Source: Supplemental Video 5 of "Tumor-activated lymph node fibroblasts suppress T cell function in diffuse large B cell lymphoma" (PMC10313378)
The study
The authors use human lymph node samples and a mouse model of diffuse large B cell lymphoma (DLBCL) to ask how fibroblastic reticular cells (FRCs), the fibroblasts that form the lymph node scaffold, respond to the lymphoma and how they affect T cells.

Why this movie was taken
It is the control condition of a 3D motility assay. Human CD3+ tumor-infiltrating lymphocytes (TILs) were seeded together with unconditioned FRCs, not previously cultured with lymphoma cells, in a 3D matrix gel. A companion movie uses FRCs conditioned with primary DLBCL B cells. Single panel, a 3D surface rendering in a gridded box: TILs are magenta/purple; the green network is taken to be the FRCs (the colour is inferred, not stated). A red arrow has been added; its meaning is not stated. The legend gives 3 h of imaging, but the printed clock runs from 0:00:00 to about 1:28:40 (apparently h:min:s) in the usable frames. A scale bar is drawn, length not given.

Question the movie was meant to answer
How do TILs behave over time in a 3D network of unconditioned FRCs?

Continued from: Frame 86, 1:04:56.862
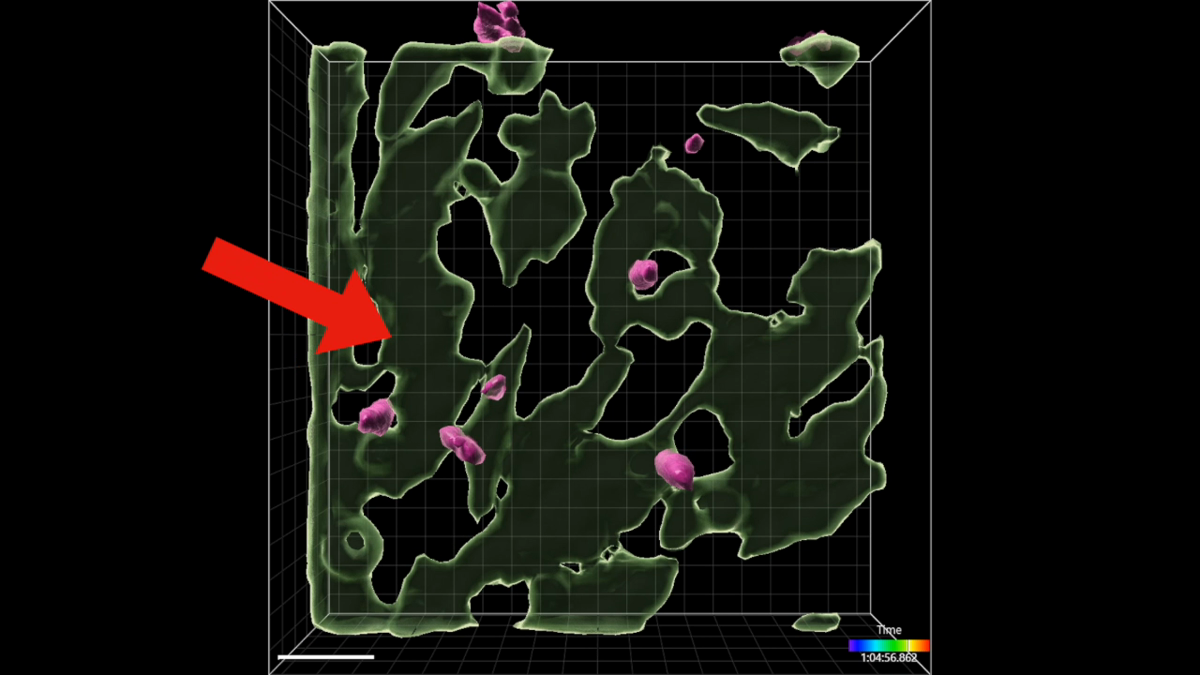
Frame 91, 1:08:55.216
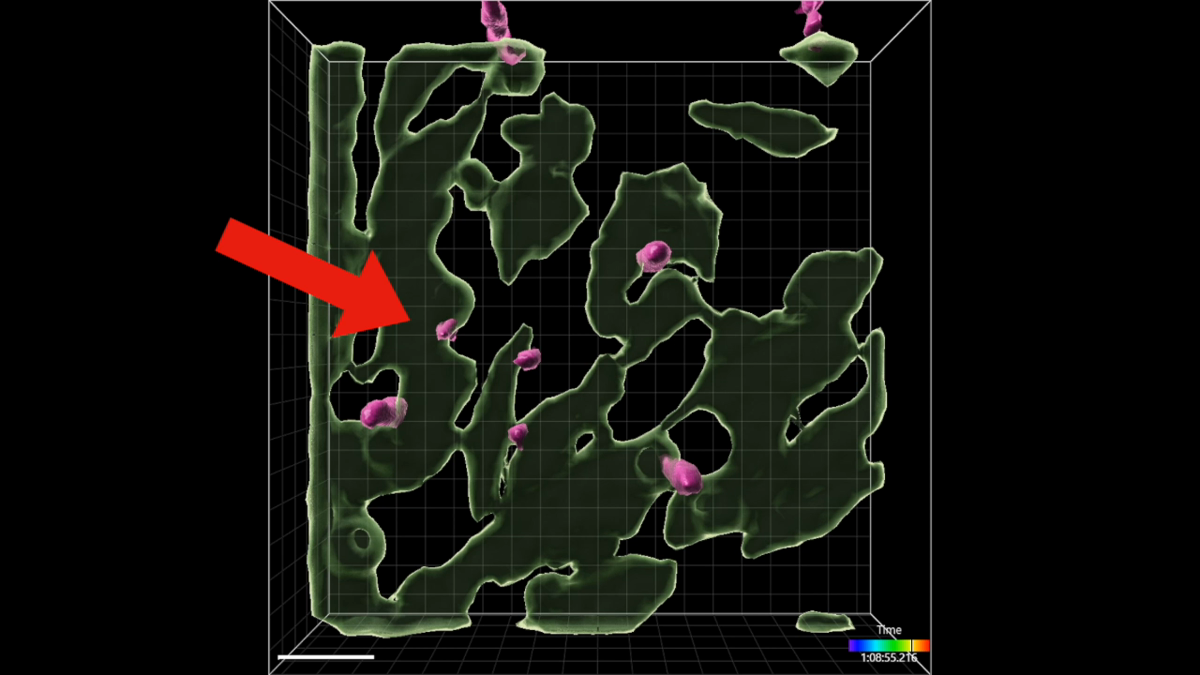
The TIL group on the left-hand FRC sheets disperses further: the two-lobed body and its smaller neighbour are replaced by three small, separate bodies. One now sits on the sheet margin near the arrow, and two lie along the adjoining FRC strip. This fits the two-lobed body having been two touching cells that broke contact and crawled along stroma, one perhaps covering several body lengths in four minutes, a plausible T-cell pace. Identities remain uncertain across a single time step.

The resident left-margin TIL stretches across its gap edge, partly beneath the FRC surface, so it is probably spreading or probing under the sheet. The lower-margin TIL grows a tapered tail, perhaps a uropod, yet barely travels, and the central TIL shifts less than a body length. Both outer TILs extend away from the FRCs again, the upper-right one repeating its earlier stretch. The free-gel TIL disappears from view.

The FRC lobe carrying the central TIL is coming loose: the gap under that cell lengthens into a slit, leaving the lobe's right flank held by a thread beside its intact left stalk. A strand closes the upper-left gap, while a slit opens along the left half of the bottom sheet, which stays attached on its other side; thresholding may contribute.

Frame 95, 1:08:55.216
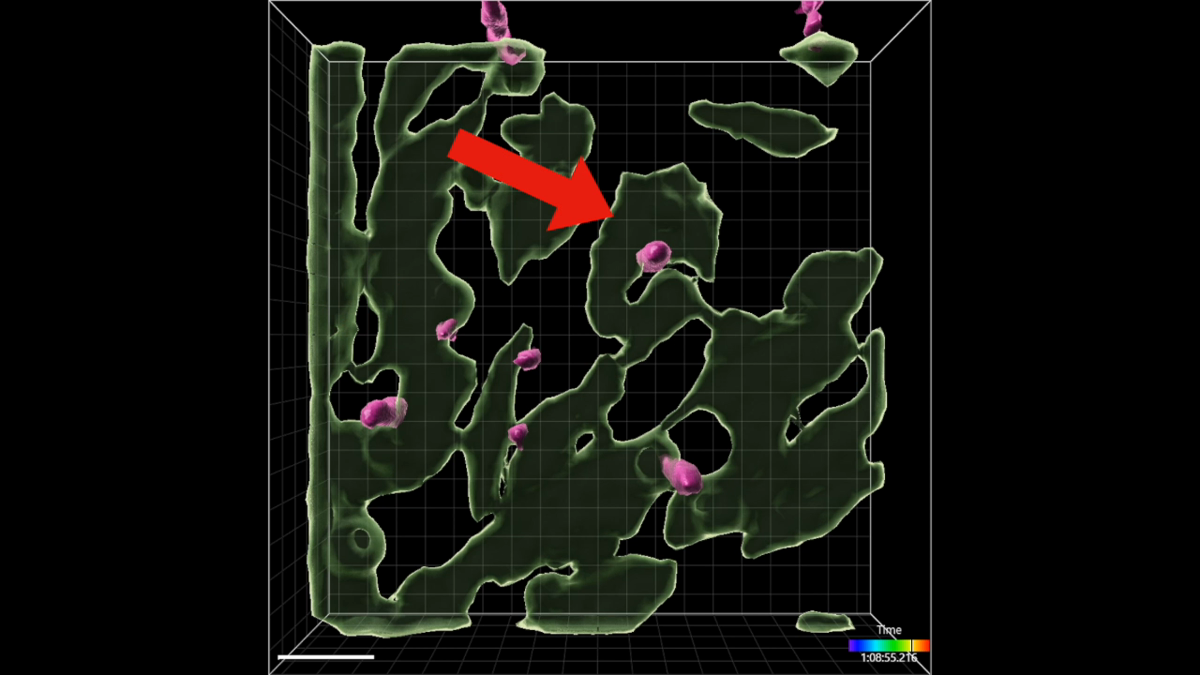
The system has not moved on: the clock still reads 1:08:55, and every TIL and FRC surface keeps its shape and position, so this is a held time point that cannot count as further evidence of pausing or stable adhesion. Only the added arrow changes, shifting from the small TIL on the left-hand FRC margin to the upper central FRC lobe, which carries the rounded central TIL.

The authors may be contrasting a recently appeared TIL with one that has stayed local for at least half an hour, or simply pointing out successive TIL–FRC contacts. The central TIL's compact shape beside a small FRC gap fits a paused, weakly polarised cell, probably held by local adhesion, although confinement by the gel could also limit its travel. The opening in the left FRC sheet, previously covered by the arrow, is newly visible rather than newly formed.

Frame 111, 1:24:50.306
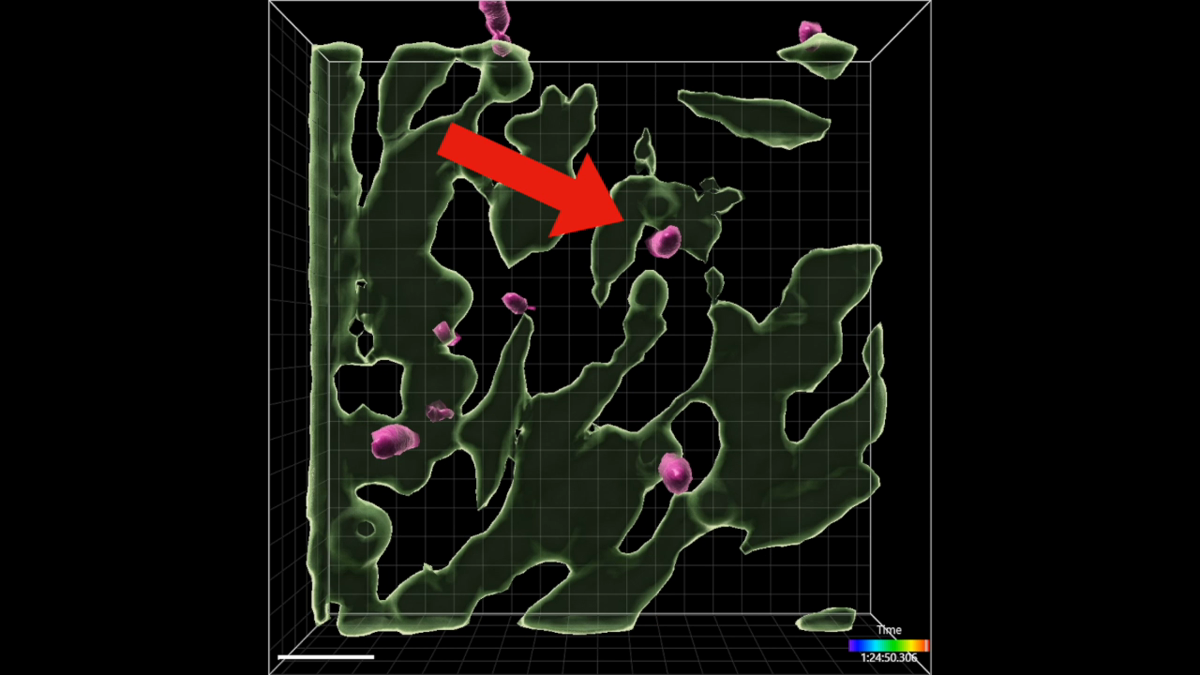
The TILs keep their split between residents and roamers while the FRC scaffold around the central TIL comes apart. The FRC lobe carrying that cell has lost its links to the right-hand sheet by 1:13, and its left stalk parts by 1:21, leaving a blunt finger below and a shrinking, frayed island above. This stepwise order suggests retraction, possibly actomyosin-driven, but the FRC surface is also slowly shrinking across the whole field, so a fading signal against a fixed threshold could break the thinnest links in the same way. The central TIL stays at the island's margin, moving less than a body length, which fits local adhesion but does not exclude trapping in the gel.

Small TILs keep redistributing: at 1:13 two gather near the left-margin resident and others lie in free gel. At 1:17 no separate small TIL is visible, and the resident forms a joined body nearly twice its earlier area, so one or more have probably touched or overlapped it. An elongated body then spans two FRC strips, and three separate bodies finish, one in free gel near a strip tip. They are probably crawling and making short contacts, but their identities cannot be followed. The resident shifts only slightly, and the lower-margin TIL loses its tail and rounds up, so that polarity was transient. The slit in the bottom FRC sheet closes.

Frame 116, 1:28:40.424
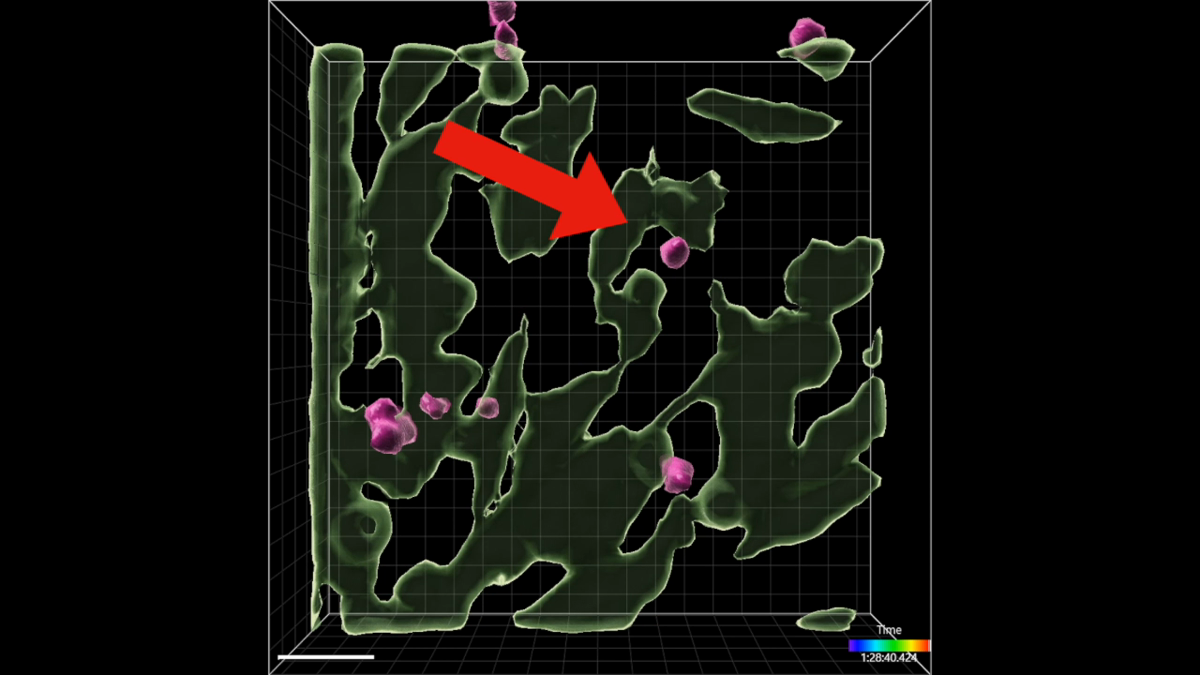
The small TILs redistribute again, and the left-margin resident becomes the centre of a new contact. It changes from a single elongated body to a three-lobed cluster, while two small TILs leave the strip tip and the sheet margin and another appears in the notch between FRC strips. Probably one joined the resident and the other crawled several body lengths to the notch, a plausible T-cell pace, but a single time step cannot prove identities. A third stays nearby.

The central TIL remains rounded and shifts by only a fraction of its body, now lying mostly in the gap beside its FRC island. Gel confinement or a small hidden contact could hold it as well as broad adhesion. The lower-margin TIL also stays paused.

The FRC island's left arm rejoins the finger below, so the separation I read as retraction was reversible, or partly a thresholding effect. Overall, these unconditioned FRCs accommodate both long-paused TILs and brief, repeated contacts; without the conditioned comparison, this cannot show what lymphoma changes.

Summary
Unconditioned fibroblastic reticular cells (FRCs) form a sheet-like network on which tumor-infiltrating T cells (TILs) rest, crawl and make contacts. In lymph nodes, FRC chemokines and LFA-1/ICAM-1 binding support such movement (PMC4755752); neither is labelled here. At 0:00 the sparse TILs mostly lie on or beside FRCs. One crawls along the lower margin until about 15 min, then stays within a body length to 1:28. The central TIL is local from about 27 min, wandering within roughly two body lengths, and a larger TIL body persists at the left margin. Small TILs roam: possible crossings of cell-free gel appear by 26 min, and others redistribute over the left FRC sheets from about 46 min onward. The left-margin body repeatedly joins and separates from small ones, ending as a three-lobed cluster at 1:28; at about 1:01 the joined body covers about the same area as the separate bodies before and after, so these are probably touching cells. Meanwhile the FRCs make and break bridges, and the visible FRC area falls by about a fifth. Surface thresholding may contribute to thin breaks and to small TILs vanishing.

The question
With unconditioned FRCs, TILs behave heterogeneously. Some dwell for an hour or more while changing shape; others probably crawl, touch FRCs or other TILs briefly, and leave. Long dwelling shows at 0:26, 0:57, 1:08 and 1:28; roaming and changing contacts show best from 0:46 to 1:28. I find no net accumulation or common direction: the count of visible bodies fluctuates between about four and nine without a trend. The movie answers the question partly. It holds 24 time points about four minutes apart, too few to track small TILs securely; depth is hard to judge, adhesion and gel trapping look alike, TILs at the top edge are cut by the field, and the clock covers only about half the stated 3 h. The companion movie with lymphoma-conditioned FRCs, over the same clock times, shows large TILs that stay about as local as these but no small roaming bodies. That would fit reduced motility, but it is one field per condition and the renderings may filter small objects differently.

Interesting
1. Larger TIL bodies stay, whereas smaller ones come and go. From one time point to the next, the nearest body lies over about one body length away for more than half of small bodies but fewer than one in ten large ones. The large could be activated blasts or clusters and the small motile cells, or small bodies could be fragments and partly detected cells. Confidence is moderate for the pattern, low for its cause. Test with nuclear and membrane labels, faster imaging and activation markers.

2. The lower and central TILs dwell at rims of FRC gaps. Edges may offer adhesive ligands, TIL contact may loosen the sheet, or gaps may simply be where TILs are easiest to see. Confidence is low. Test by comparing TIL positions with randomised ones, blocking ICAM-1/LFA-1, and imaging FRCs without TILs.

3. The FRC network thins and divides: the upper-right sheet loses about 40% of its area between 0:26 and 1:08, and the central lobe loses its right-hand links by 1:13. FRCs contract through podoplanin-driven actomyosin (PMC8325952), which could cause this, but so could fading signal against a fixed threshold; the conditioned companion also loses FRC area, about a tenth, so thinning is not unique to this condition. Confidence is moderate for the change, low for its cause. Test with raw intensities, a stable membrane label and ROCK inhibition.

